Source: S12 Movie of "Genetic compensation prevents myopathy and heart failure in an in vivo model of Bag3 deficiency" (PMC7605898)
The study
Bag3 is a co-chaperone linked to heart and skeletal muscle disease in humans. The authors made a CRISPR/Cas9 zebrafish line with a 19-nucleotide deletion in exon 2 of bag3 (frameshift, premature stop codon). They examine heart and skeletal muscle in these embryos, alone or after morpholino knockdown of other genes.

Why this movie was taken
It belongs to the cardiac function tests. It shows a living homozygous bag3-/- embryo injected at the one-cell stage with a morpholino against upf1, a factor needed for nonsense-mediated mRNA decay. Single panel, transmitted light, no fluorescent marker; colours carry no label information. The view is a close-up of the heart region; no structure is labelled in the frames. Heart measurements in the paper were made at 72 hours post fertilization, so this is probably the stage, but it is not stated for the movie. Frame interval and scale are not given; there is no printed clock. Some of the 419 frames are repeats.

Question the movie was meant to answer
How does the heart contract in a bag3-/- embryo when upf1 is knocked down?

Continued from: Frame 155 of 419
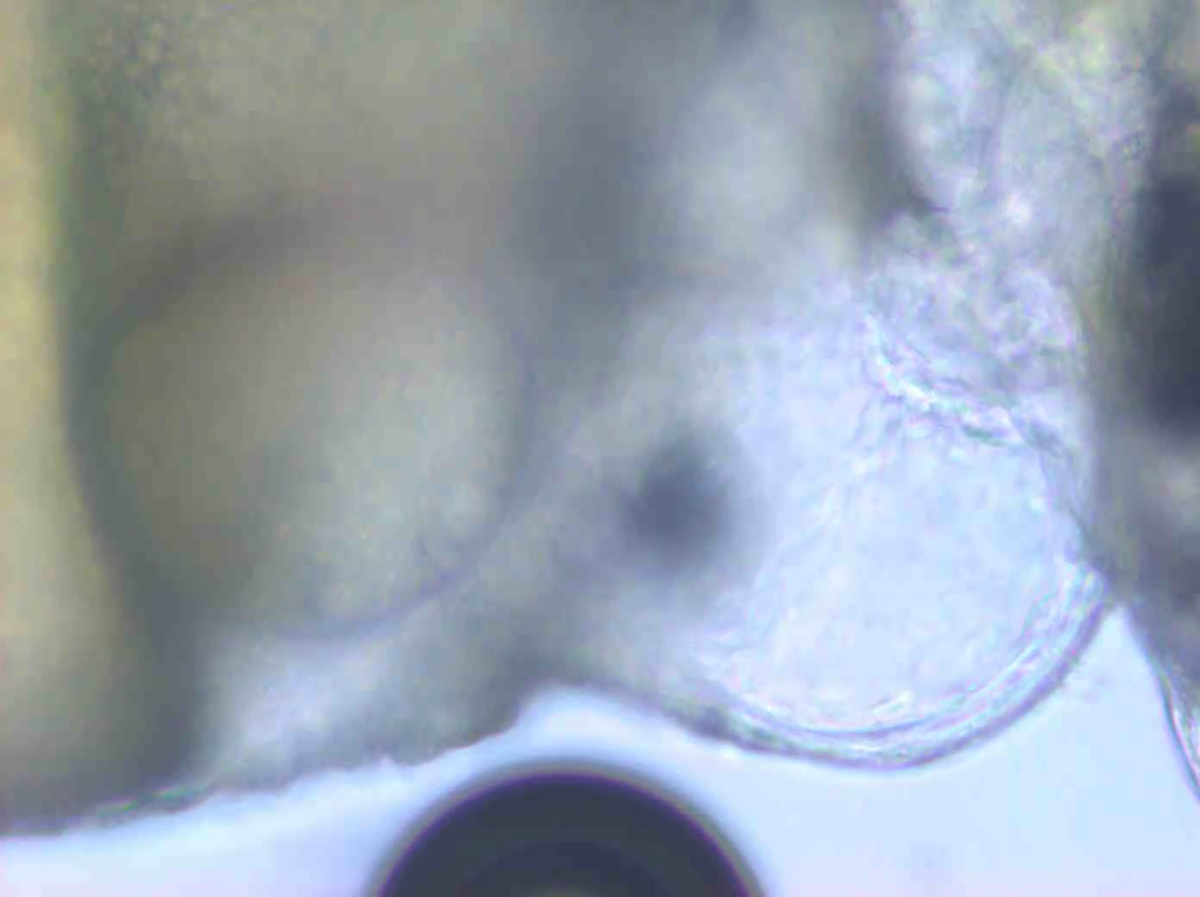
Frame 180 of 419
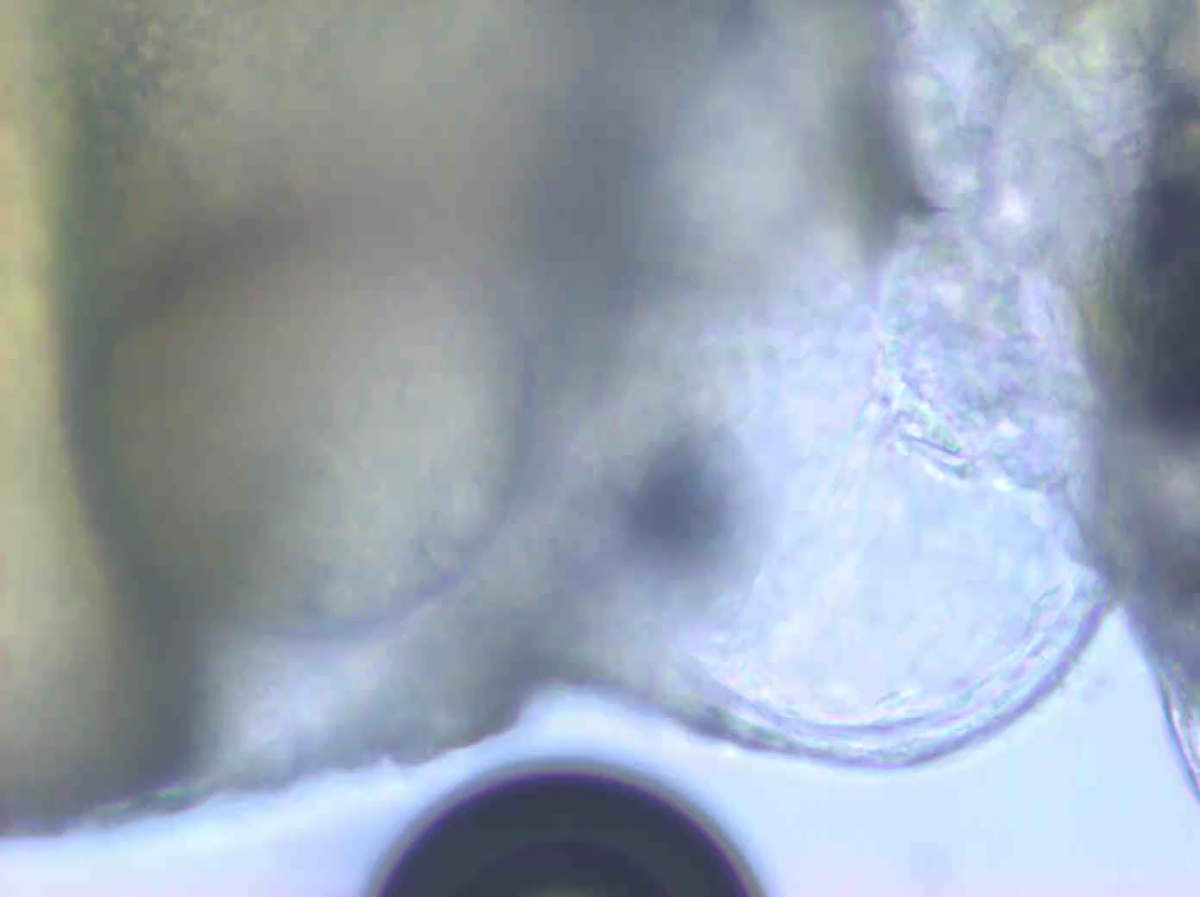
The heart passes through its fast phase in three steps, repeating the earlier order. The thin wall's faint wrinkling becomes a full, beaded collapse toward the yolk while the granular margin swings steep. Next, the granular tissue reaches furthest along the yolk and thickens into a folded band as the wrinkles begin to fade. It then draws back into a rounded lobe with the dark cleft, and the clear space smooths again.

This is the sequence expected if a thin-walled atrium contracts first, fills the granular ventricle, and the ventricle then contracts while the atrium relaxes. The return to the lobe is therefore shortening, not refilling. Because the thin wall had already begun to move on its own, simple dragging by the granular chamber is unlikely to explain the whole collapse.

The body wall is again drawn in slightly during the collapse and moves back afterwards. No blood cells can be followed between the chambers, so ejection is still unshown.

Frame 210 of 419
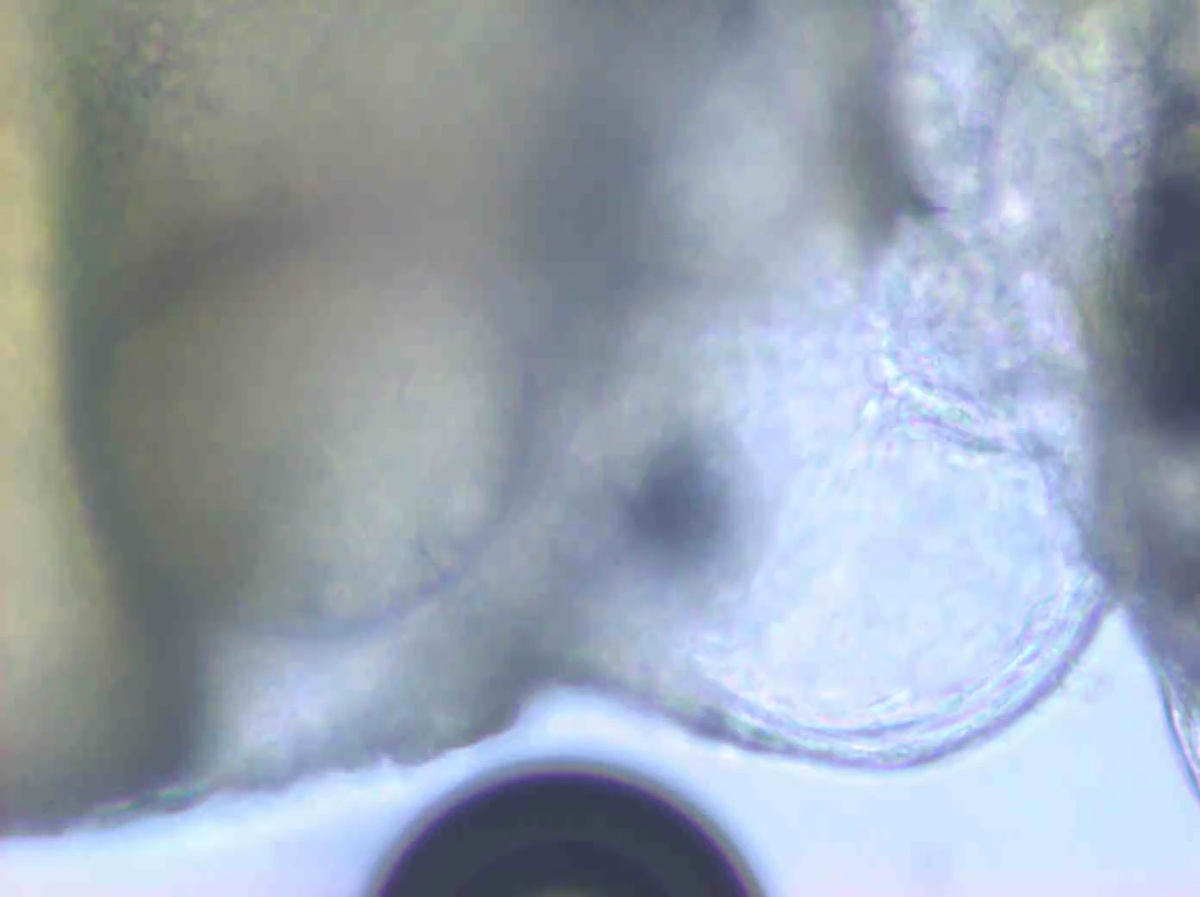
The granular chamber retreats dorsally through several intermediate postures. Its lobe with the dark cleft draws up in a few steps and becomes the slanting, folded edge seen in both earlier beats. The yolk-side part of the margin travels most, while its head-side corner barely moves, as if anchored, perhaps at the atrioventricular junction.

The steps follow at nearly equal intervals, so the abrupt jumps and pauses elsewhere come largely from sparse, repeated pictures, and contraction speed cannot be judged. Cardiomyocytes may still be shortening the ventricle here, but the slow rise of the margin also fits gradual filling of the thin-walled chamber below it.

That chamber's outline stays smooth as it enlarges, and the body wall moves very slightly outward. This is what a filling atrium would do, so the clear space need not be pericardial fluid. The movement is reproducible, but how much blood enters or leaves remains unmeasured.

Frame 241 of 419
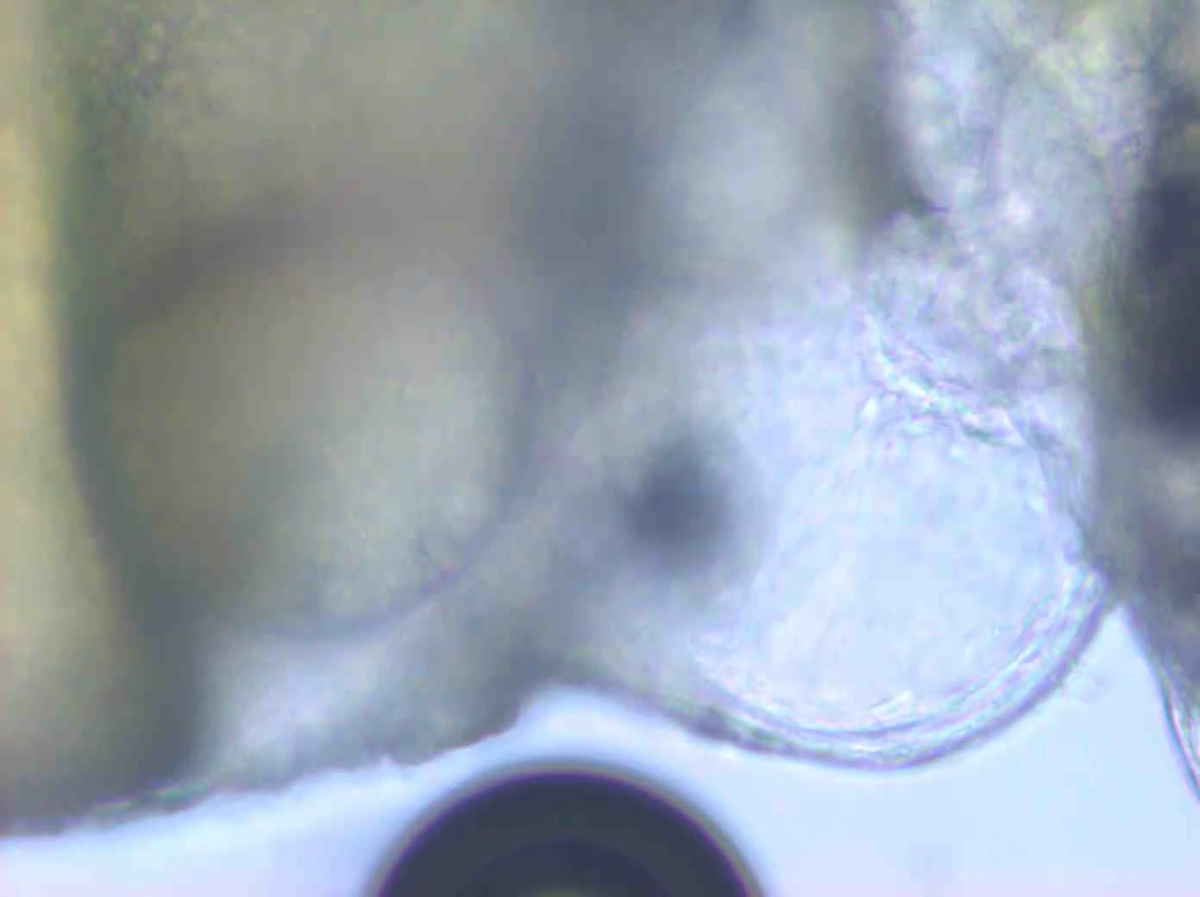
The granular chamber settles slowly and then rests, much as it did in the earlier beats. In a few small steps its slanting margin rises slightly, its head-side edge shifts a little toward the head, and the inner texture regroups, before the last picture is held. This is the end of the slow phase that follows each fast contraction.

The decelerating motion could be inner folds packing together as the ventricle finishes shortening. It could also be passive, with the thin-walled chamber below, probably the atrium, nearly full and pressing the boundary dorsally. In zebrafish larvae the ventricle receives much of its blood only when the atrium contracts (PMC8771564), so it would be expected to stay small at this point.

The regrouping texture could include blood cells shifting inside the chamber, but none can be followed into a vessel. The clear space stays smooth, so its next collapse has not begun.

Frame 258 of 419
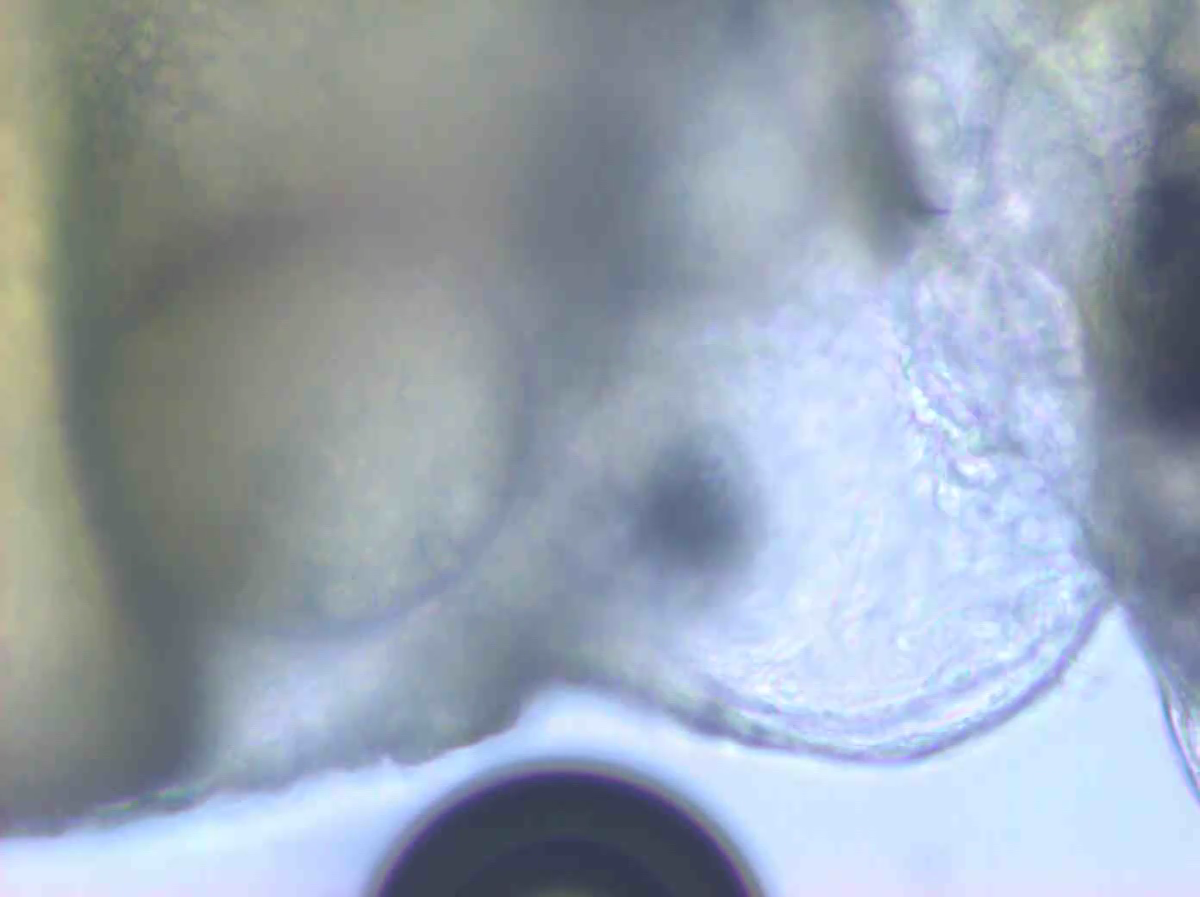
The heart starts its fast phase again, the third time it has appeared, and the thin wall once more leads. Its head-side contour shifts toward the yolk and becomes beaded while the granular margin changes only in its folds. In the next step the contour collapses, folds spread across the clear space, and the granular margin swings from slanting to steep. A further step brings the granular tissue furthest along the yolk.

The inner ventral contours crinkle and partly separate from the body wall, which is drawn in slightly. A thin-walled chamber, probably the atrium, contracting inside the pericardium and pulling away from it would do this, while the granular ventricle fills. The gap it leaves at the body wall is probably pericardial space, so lumen and pericardial fluid may both contribute to the clear region.

The lead of the thin wall makes a slack lining dragged by the granular chamber unlikely. The recurrence fits regular excitation of the cardiomyocytes, but no blood cells can be followed, so ejection remains unshown.

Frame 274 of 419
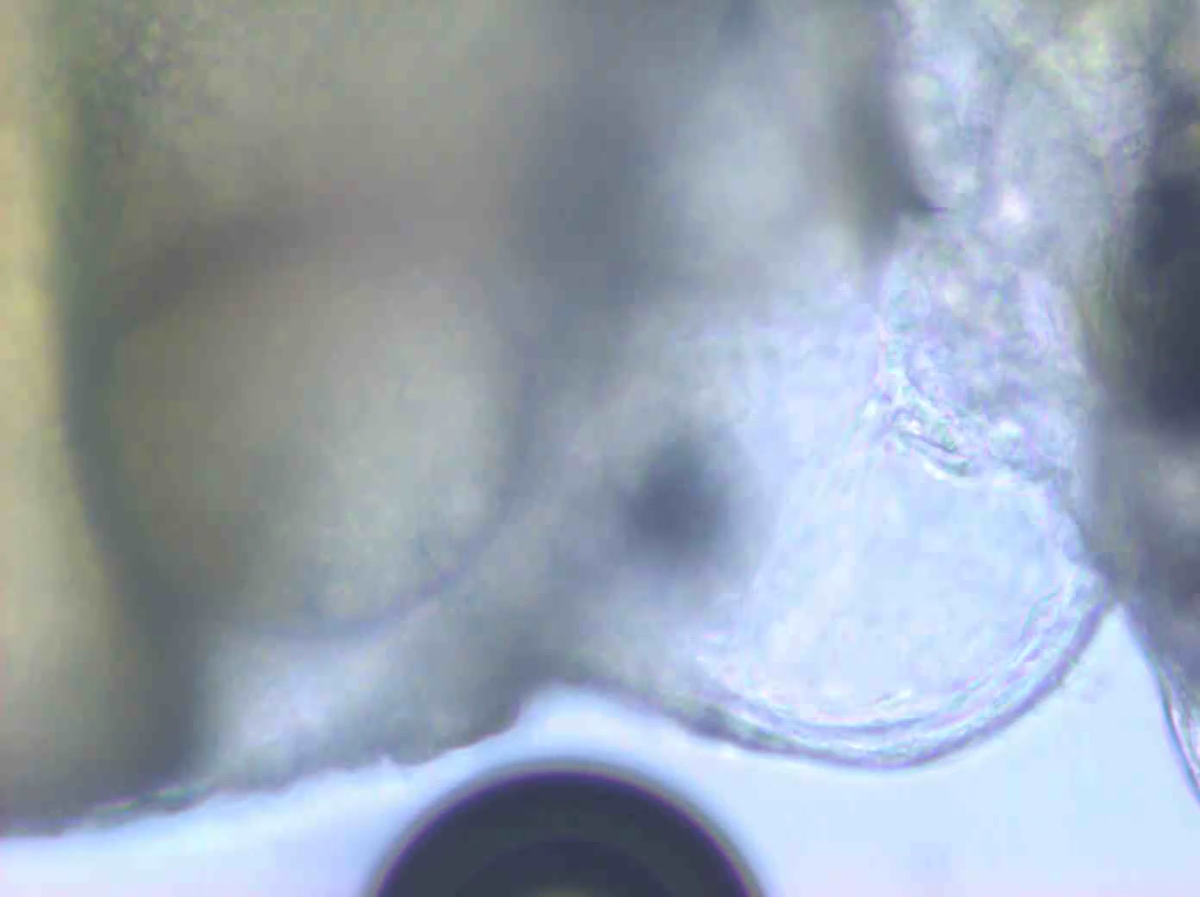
The granular chamber shortens while the thin-walled chamber relaxes and probably refills. In one step the folds across the clear space largely vanish as the granular margin, steep beside the yolk, draws dorsally into a folded band. A second step packs this band into a compact lobe with the dark cleft, leaving the clear space smooth and rounded.

A fine contour now runs from the lobe's head-side corner toward the ventral wall, and the inner ventral contours lie smoothly along the body wall again, which moves back outward. A thin atrial wall stretched by incoming blood and attached near the atrioventricular junction would look like this. The retreating ventricle may also stretch that wall by pulling the junction dorsally.

The recovery recurs from beat to beat, so the two chambers still alternate shortening and relaxation. How much blood moves remains unknown.

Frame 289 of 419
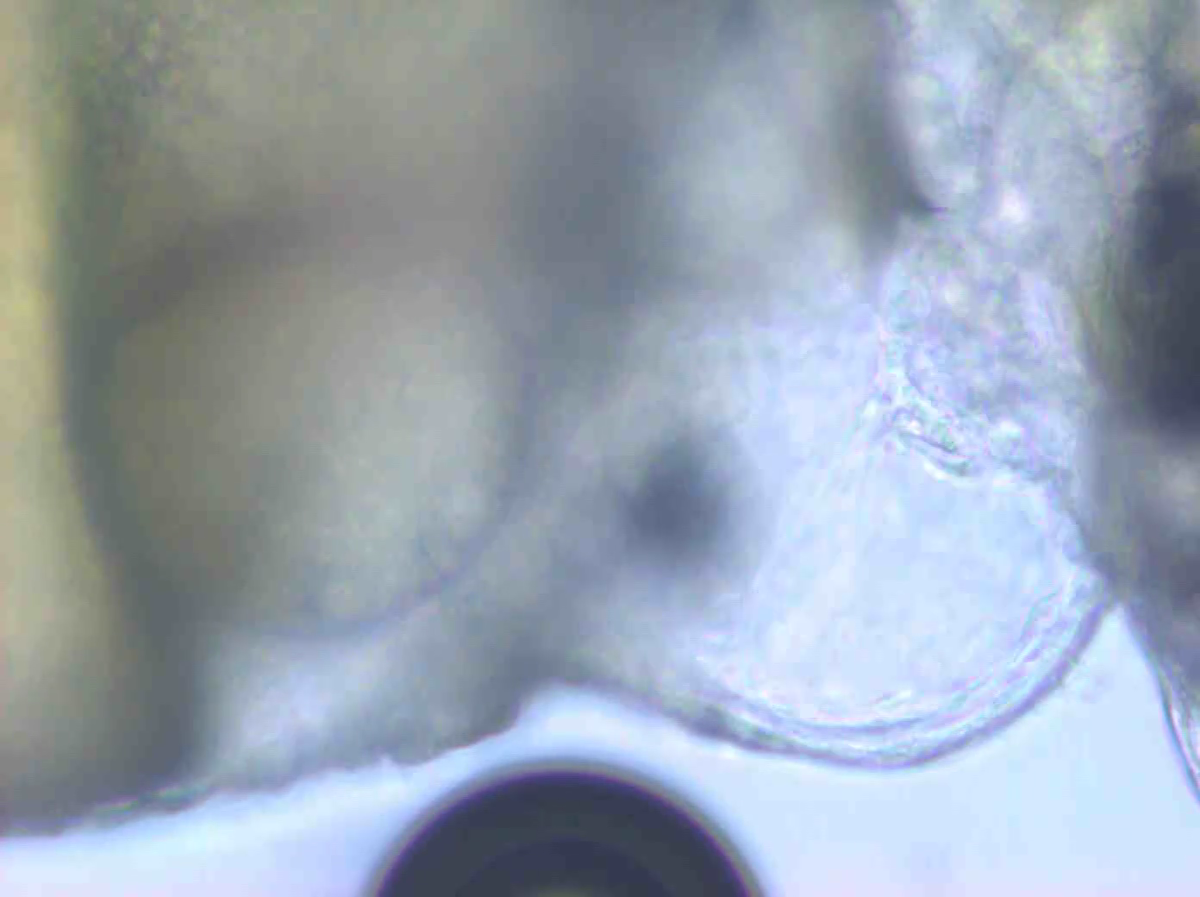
The heart does not visibly move in this interval. The granular chamber keeps its compact lobe with the dark cleft, and the thin contours around the clear space stay smooth and taut, with no wrinkling and no shift along the ventral body wall.

In the previous beats the lobe kept retreating through this part of the cycle, so a real quiet phase is unlikely here. Nothing drifts inside either chamber, and the picture is held about twice as long as usual, as if one moment had not been recorded. The stillness is thus no evidence of conduction block, slow rhythm or arrest in this bag3-/- embryo with upf1 knocked down.

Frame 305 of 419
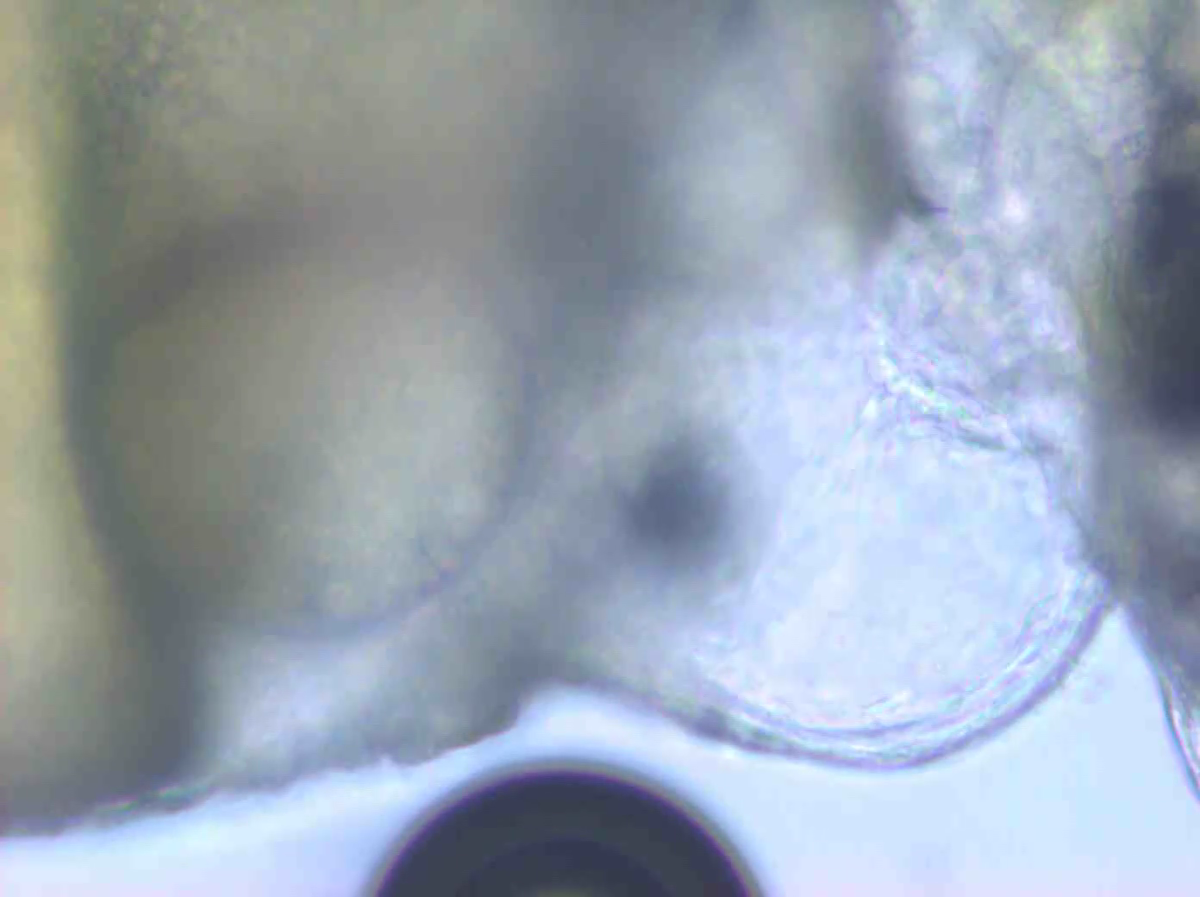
The granular chamber moves on from the held posture, so the preceding stillness was not arrest. Its compact lobe with the dark cleft draws dorsally in one early step and flattens into a slanting, folded edge. A smaller step follows, regrouping the tissue inside while the margin rises only slightly.

The yolk-side margin again travels most and the head-side corner stays nearly fixed, perhaps anchored at the atrioventricular junction. This is the fourth time the chamber has retreated in this way, roughly 90 frames apart, which suggests a fairly regular rhythm, though the frame rate is unknown.

Rounded, cell-sized outlines become clearer inside the chamber after the second step. They could be blood cells left in the lumen or bulging cardiomyocytes in the compacted wall. None can be followed out of the chamber, so neither ejection nor incomplete emptying is shown. The clear space smoothly takes up the vacated room, which fits a filling thin-walled chamber, probably the atrium, pressing the boundary dorsally as the ventricle ends its contraction.

